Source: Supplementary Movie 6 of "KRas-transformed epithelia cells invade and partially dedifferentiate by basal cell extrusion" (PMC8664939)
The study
The authors use the transparent skin of living zebrafish embryos as a model of a simple epithelium. They switch on cancer-linked genes in scattered cells of the outer epidermal layer (the periderm), using the krt4 promoter, and film what becomes of those cells and their neighbours.

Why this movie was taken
It tests cMyc, a cancer gene implicated in metastasis, for comparison with another oncogene, KRasV12. Injected embryos carry krt4:mCherry-T2A-cMyc in a mosaic, so magenta should mark cells expressing the construct. Green is most likely Lifeact-EGFP, an actin label, in the periderm; this is inferred from the paper's other movies, as the caption gives no colours. Embryos were anaesthetised, mounted in agarose and imaged by confocal microscopy at about 28 °C. One panel, two merged colours. The printed clock (hours:minutes:seconds) runs from 00:00:00 to 08:35:00, about 5 min per frame. The embryo's exact age, the body region and the scale are not given.

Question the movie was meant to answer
How do cells expressing cMyc behave in the epidermis over several hours, and does their position, shape or grouping change?

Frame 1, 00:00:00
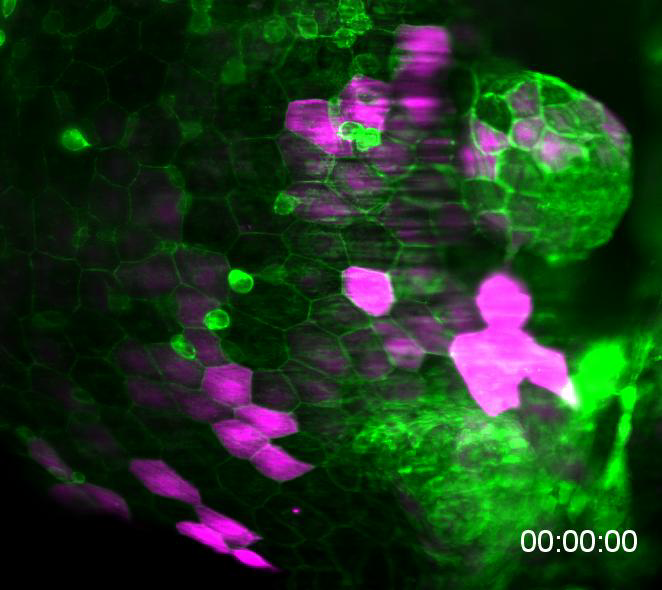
The periderm is the outermost skin layer of the embryo, a one-cell-thick sheet of flat, polygonal cells. Junctions anchored to cortical actin seal these cells together, so the sheet works as a barrier and stays continuous by holding, reshaping or expelling its members. Here scattered cells make cMyc, a transcription factor that drives growth and biosynthesis. The T2A sequence releases mCherry as a separate protein, so its brightness roughly reports construct expression, not where cMyc sits. The test is whether such cells stay in place, change shape, regroup or leave.

At the start the sheet is intact: Lifeact, presumably, outlines a continuous cell mosaic, with stronger cortical actin over a rounded bulge, perhaps a fin bud or the eye. Expression varies widely from cell to cell. Many strongly positive cells remain flat and angular within the sheet, singly or in small clusters; the streaking near the bulge is probably tissue movement during scanning. The exception is a very bright group beside the bulge, where a rounded lobe joins a broad, angular mass. That could be one cell rounding up against others, but saturation hides the borders. Small, round actin-bright cells lie among the polygons, possibly ionocytes or leukocytes.

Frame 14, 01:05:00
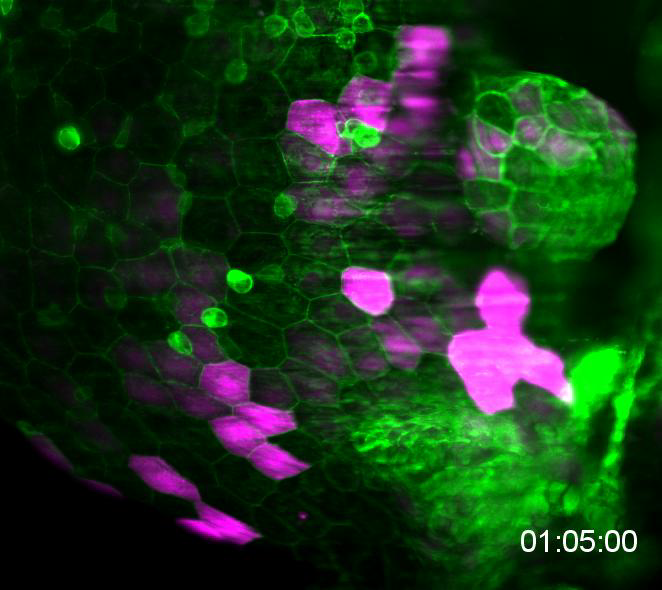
Over this first hour, the cMyc-expressing cells mostly hold their places in the periderm. The chain of strongly positive cells keeps its shared borders, the isolated bright cell stays wedged among the same neighbours, its corners perhaps slightly softer, and none visibly divides or crawls away. Their junctions therefore still carry the sheet's tension, and cMyc has not visibly loosened them on this timescale.

The rounded lobe beside the bulge neither pinches off nor lifts away, and its outline ends a little more angular. In other epithelia, extrusion often finishes within an hour, so my suggestion of a cell rounding up is weaker; a cell draped over the fold beside the bulge fits as well.

Positive cells along the embryo's lower margin dim or disappear together as that whole edge recedes, so the curved skin probably tilted out of the imaged depth rather than expelling them. Several small actin-bright cells change shape or spacing, including one that loses its pointed tip, showing them less fixed than the polygons.

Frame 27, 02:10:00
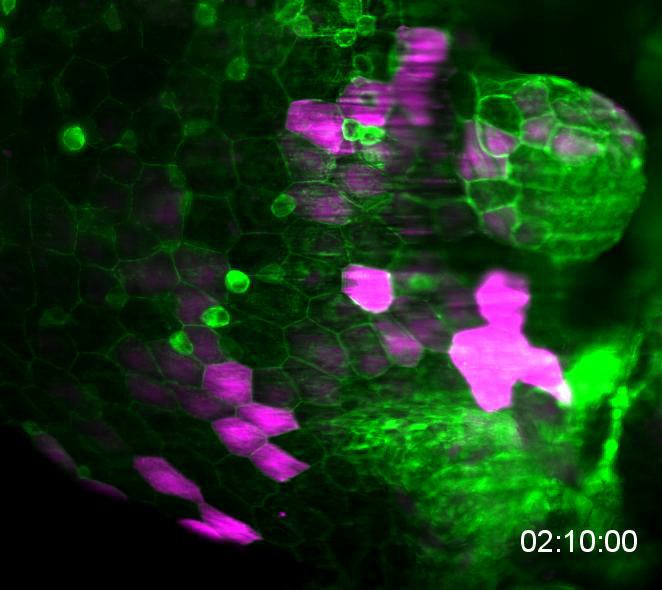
Two hours in, the cMyc-expressing cells are still built into the periderm. The chain of positive cells keeps its shared, straight borders, the isolated bright cell keeps its neighbours, and none divides, spreads or leaves. Either cMyc does not disturb adhesion and tension here, or its transcriptional effects have yet to change cell mechanics.

The lobe beside the bulge stays joined to the broad mass and gains a corner instead of rounding, further weakening the extrusion idea. Beyond the mass, an actin-rich strand smooths around 01:30 and is knotted again by 02:10, much as it was in the first hour. This looks like a pattern that comes and goes, from local contraction or from a fold moving, and nothing ties it to cMyc.

The bulge's far edge moves slightly outward while its epithelium stays continuous, fitting growth or a small tilt. Between two positive cells, the small actin-bright cells now sit as two adjoining rings. A tiny mCherry-positive speck near the lower margin moves by about one small-cell diameter relative to the chain, mostly before 01:45, so it is not fixed in the sheet; it may be a loose or carried cell fragment.

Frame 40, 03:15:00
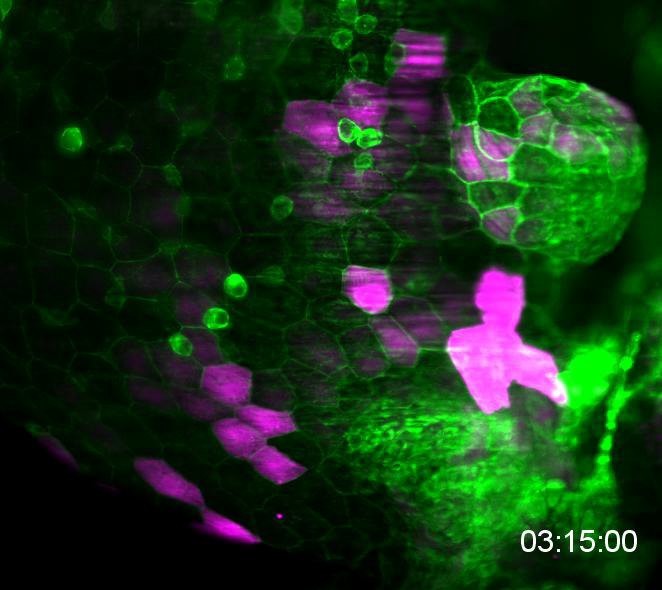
The cMyc-expressing cells remain members of the periderm three hours in, but the isolated bright cell may be starting to change shape. Its outline and neighbours persist while mCherry gradually dims on one side and stays concentrated in a rounder part opposite. Because mCherry is cytosolic, the cell is probably becoming thicker there, although local tilt could do the same. No closing actin ring surrounds it, so this is not yet extrusion. The chain keeps its shared borders, and the lobe beside the bulge stays attached and blocky.

Just beneath the two small actin rings, a diffuse actin patch breaks into fragments and then condenses into a third compact ring. An ionocyte opening its apical surface between periderm cells would look like this, as would a leukocyte rounding up.

More of the bulge's base comes into view with its junctions continuous, while positive cells at the lower margin fade further, again favouring tilt or growth over cell loss.

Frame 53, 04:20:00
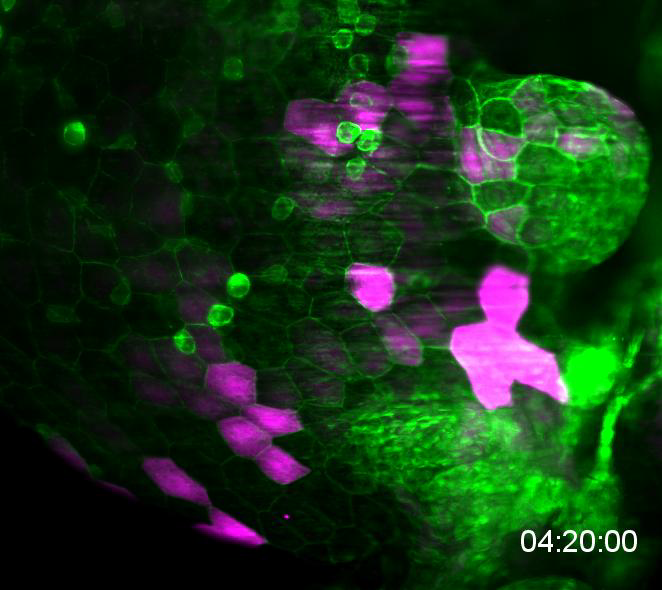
The periderm still holds its cMyc-expressing cells in place after four hours. The chain keeps its shared borders, and none of the strongly positive cells divides or leaves. The isolated bright cell regains mCherry along the edge that had dimmed, although one corner stays faint, so local thickening is doubtful. Its lower border remains rounded, but no closing actin ring surrounds it. The lobe beside the bulge softens into a rounder outline yet stays broadly joined to the mass, so it is not detaching.

On the bulge, an elongated, weakly positive cell gains a bright actin bar along one long side by about 04:15. This could be cortical contraction in that cell or a fold at its border.

Among the small actin-rich cells, a fourth ring becomes clear within the outline of a positive cell beside the earlier pair. That spot was already poor in mCherry, with a faint rim, in the first hours, so the small cell was probably there and is now better exposed or richer in cortical actin. It may lie above, beneath or between periderm cells; an ionocyte reaching the surface would look like this. The third ring shifts slightly relative to the pair.

The knotted actin strand smooths again, so its beading need not mean lasting contraction.

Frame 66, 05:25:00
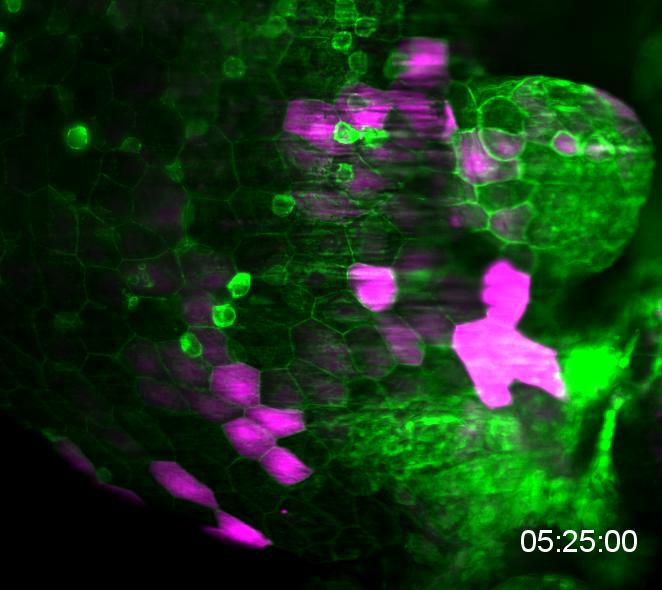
A weakly cMyc-positive cell on the bulge splits into two bodies, the first clear change of state in an expressing cell. At 04:35 it is one elongated profile with strong actin along one side; by 04:40 two rounded, mCherry-containing bodies lie side by side with strong actin around and between them. The neighbouring bulge cells do not jump at that step, so the change belongs to this cell. Its mCherry area falls by about a third over the next 10 minutes while its peak signal rises, as expected if the cytoplasm draws together and thickens. Division is the simplest reading, since a cytokinetic ring would cut one cell into two side by side. However, no rounding of the whole cell is seen beforehand, one body looks larger than the other, and both stay compact to 05:25, so contraction before extrusion, or fragmentation of a dying cell, remains possible. With no nuclear marker, and only one case, the change cannot be pinned on cMyc.

The strongest expressers do not follow: the chain keeps its shared borders, the isolated cell keeps its place, and the lobe stays attached to its mass. Among the small actin-rich cells, one of the adjoining pair loses its ring for an irregular, flattened shape while its partner stays compact, and the two edge apart by only a fraction of a cell diameter. So little displacement argues against a migrating leukocyte and suits a resident cell such as an ionocyte, though identity remains unproven.

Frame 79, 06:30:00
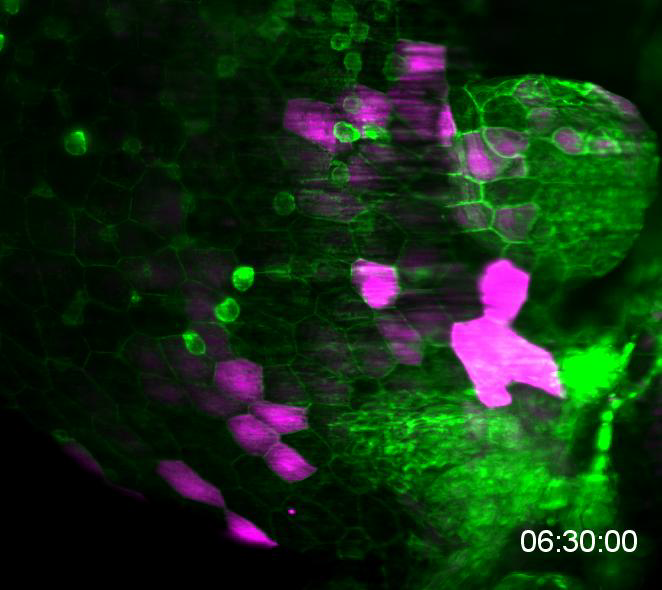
The strongest cMyc expressers still belong to the periderm, but the lobe beside the bulge is rounding again. Its blocky, notched side smooths and its join to the broad mass narrows modestly, without breaking. A dark crease crosses it from about 06:05 to 06:25 and then goes, perhaps a surface fold. Cortical contraction could round a cell this way, but the lobe has rounded and reversed before, and saturation hides any closing actin ring.

The two bodies on the bulge both persist, and their centres move apart by about a fifth. Daughters settling within the sheet would do this, although tilt of the curved bulge could contribute. The softer actin rim is weaker evidence, because the whole image dims from about 05:50.

At the bulge's base a compact mCherry-positive spot, much smaller than a cell, is bright at 05:35 and gone by 05:50; a flat positive cell with clear junctions then occupies the place. It may be part of that cell seen across the fold, or a passing fragment.

Two of the three small actin-rich cells above the chain extend points toward each other between about 05:25 and 06:00 and then round up again. Such transient protrusions show active cortical remodelling in cells that otherwise hardly move. The irregular cell of the other pair also looks smaller and dimmer, at least partly through the general dimming.

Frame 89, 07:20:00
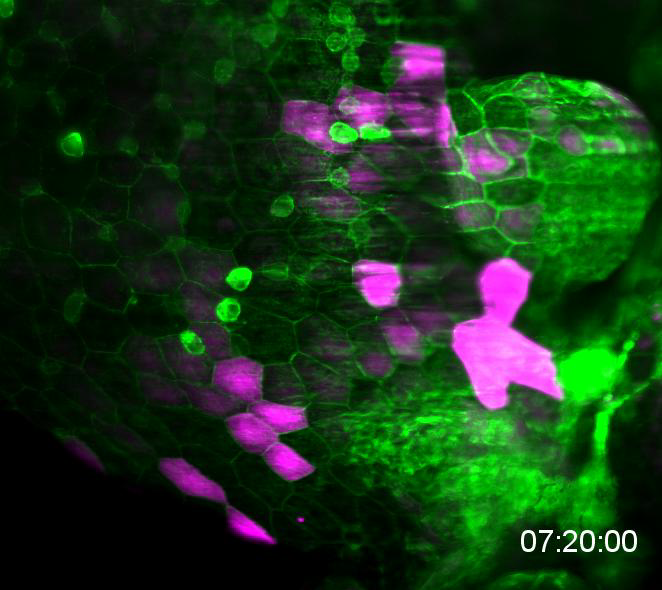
The periderm keeps its cMyc-expressing cells through this interval, and the lobe's rounding does not progress to detachment. It stays joined to the broad mass by a neck of about the same width and keeps an angular shoulder. A dark crease is present again from about 06:35 to 06:55, changes shape between frames and goes, so it looks like a shallow surface fold or scan artefact, not a separating boundary. The chain and isolated cell hold their places.

On the bulge, both small bodies persist, no farther apart than before. The actin rim of the clearer one is more diffuse, which still fits daughters resettling after division better than extrusion. At the bulge's base, junctions outline an intact mosaic of positive and negative cells. These and the faint polygons elsewhere become clearer together at 07:00, when the whole image abruptly regains the brightness it had been losing, so this is not actin recruitment.

The irregular actin-rich cell is still beside its partner: it lengthens, while its partner's ring fills in. Its brightening coincides with the recovery of the whole image and says little about the cell. Both stay where they were, so this is remodelling in place, as in a resident cell such as an ionocyte, though identity remains unproven.

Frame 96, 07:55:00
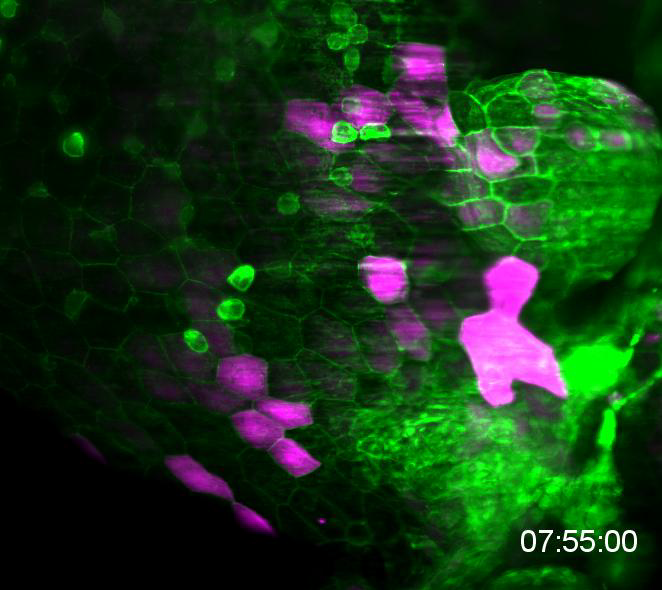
The periderm still keeps its strong cMyc expressers in place. The chain shares the same borders, the isolated cell stays put, and the lobe beside the bulge looks more angular on a neck only slightly narrower than before. Its earlier rounding has therefore not led toward extrusion. Below it, the broad mass squares off one of its two lower projections, a modest edge change that could also come from tilt.

On the bulge, both small bodies persist side by side, without clearly flattening further, so division remains favoured but unproven. Near them, another weakly positive cell appears as a bright, compact oval at 07:35 and 07:55 but as a wider, fainter profile at 07:50. A cell does not contract and respread that often in minutes, so depth or movement probably decides how compact it looks, a caution for reading single frames on this curved surface.

Of the paired actin-rich cells beside the chain of small cells above, the filled one reopens into a ring and its elongated partner also shows a clear rim, again reversible remodelling in place.

A tiny mCherry-positive speck near the lower margin shifts by roughly a third of a cell width relative to the chain, mostly in the first 20 minutes. It is therefore not fixed in the sheet; it may be a cell fragment, loose or carried by a phagocyte, but its source is not visible.

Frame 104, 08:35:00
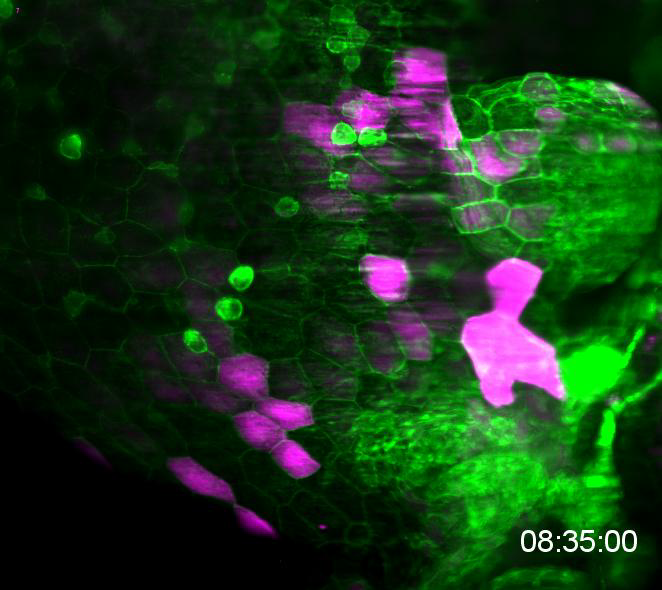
The periderm ends the film with its strong cMyc expressers still integrated. The chain shares the same borders, the isolated cell stays put, and the lobe remains attached by a neck of similar width. None visibly rounds up and leaves over eight and a half hours, so cMyc expression alone does not quickly cost these cells their place here. Slower effects, or effects on growth, are not excluded.

Positive cells along the lower margin fade around 08:15 to 08:20, then return together by 08:30, which strongly supports tilt or depth drift over expulsion. The tiny speck vanishes and returns with them at nearly the same place, so it shares their change of focus; that does not undo its earlier movement relative to the chain.

The two bodies on the bulge persist, fainter but still side by side, leaving division favoured and unproven. The weakly positive cell near them again varies between a diffuse and a compact profile, so its compact look is not a lasting contraction.

The small actin-rich cells remain the most changeable in shape: the elongated member of the pair shortens and fills in, and the ring below condenses in the last frame. They do this without leaving their places, which suits resident cells better than migrating leukocytes, without proving identity.

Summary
The periderm stays continuous because its flat cells share junctions and cortical tension, and a cell leaves only if it remodels those junctions. Over 8 h 35 min the strong cMyc expressers remain built into this sheet. The chain of four keeps its shared borders, the isolated cell stays wedged in place, and the lobe beside the bulge alternately rounds and turns angular without separating from its broad mass; its neck ends only slightly narrower. A weakly positive cell on the bulge splits into two bodies between 04:35 and 04:40; they move slightly apart by 06:30 and both persist, dimmer, to 08:35. The bulge's outer edge moves outward and its base comes further into view, fitting growth or tilt. Lower-margin cells fade as the embryo's edge there recedes. At 08:15 to 08:30 they vanish and return together, so focus or tilt probably explains much of this, though not every early margin cell is accounted for. The whole image dims from about 05:50 and recovers abruptly at 07:00, so brightness changes then are not cell events. Small actin-rich cells remodel repeatedly almost in place, and a tiny mCherry-positive speck near the lower margin wanders.

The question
Partly answered. The cMyc-expressing cells that can be followed stay in the periderm, in much the same positions and groupings; the chain and isolated cell show this at 00:00, 02:10, 05:25, 07:20 and 08:35. Their shape changes are modest: softened corners in the isolated cell and reversible rounding in the lobe. No clear extrusion, invasion or new clustering is visible. The one change of state is the split at 04:40. This agrees with stable krt4-driven Myc zebrafish, whose skin was denser than wild type at 3 days but showed no transformation unless cdc6 was added [PMC4171631]. The movie has no matched control, nuclear marker or side view, saturation hides borders within the brightest group, and mCherry only roughly reports cMyc level. It cannot exclude slower effects, or losses at the margin.

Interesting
1. A cMyc-positive cell splits on the bulge within one 5-minute step (04:35 to 04:40). Division is favoured, with moderate confidence: superficial skin cells do divide at about 30 h [PMC4309568], and Myc raises skin cell density [PMC4171631]. Against it, no prior rounding is seen and the bodies do not clearly flatten. Apoptotic fragmentation is possible; so is an extrusion that cuts a cell in two, as Src-transformed cells do in the early zebrafish embryo when a misplaced cytokinetic-type ring closes [PMC6224566]. A nuclear label, a caspase reporter, side views and mCherry-only controls would test this and any cMyc effect.

2. The small actin-rich cells are probably resident cells such as ionocytes, not leukocytes. In the pair between two positive cells, the members edge apart by only a fraction of a cell diameter in 8.5 hours. Two of the three above the chain draw about a quarter closer and point toward each other around 05:25 to 06:00, so they are not inert. If Lifeact is periderm-driven, leukocytes should not carry it. Confidence is low to moderate, and the population may be mixed. Ionocyte and leukocyte reporters would decide.

3. A positive cell has an mCherry-poor spot from 00:00, with a faint rim early on, where a clear actin ring is visible from 04:20 onward. A small cell pushing up through or beneath it could displace its cytoplasm; entosis-like engulfment is a less likely alternative. Confidence is low. Side-view stacks with a membrane label would show whether it lies inside, beneath or between periderm cells.

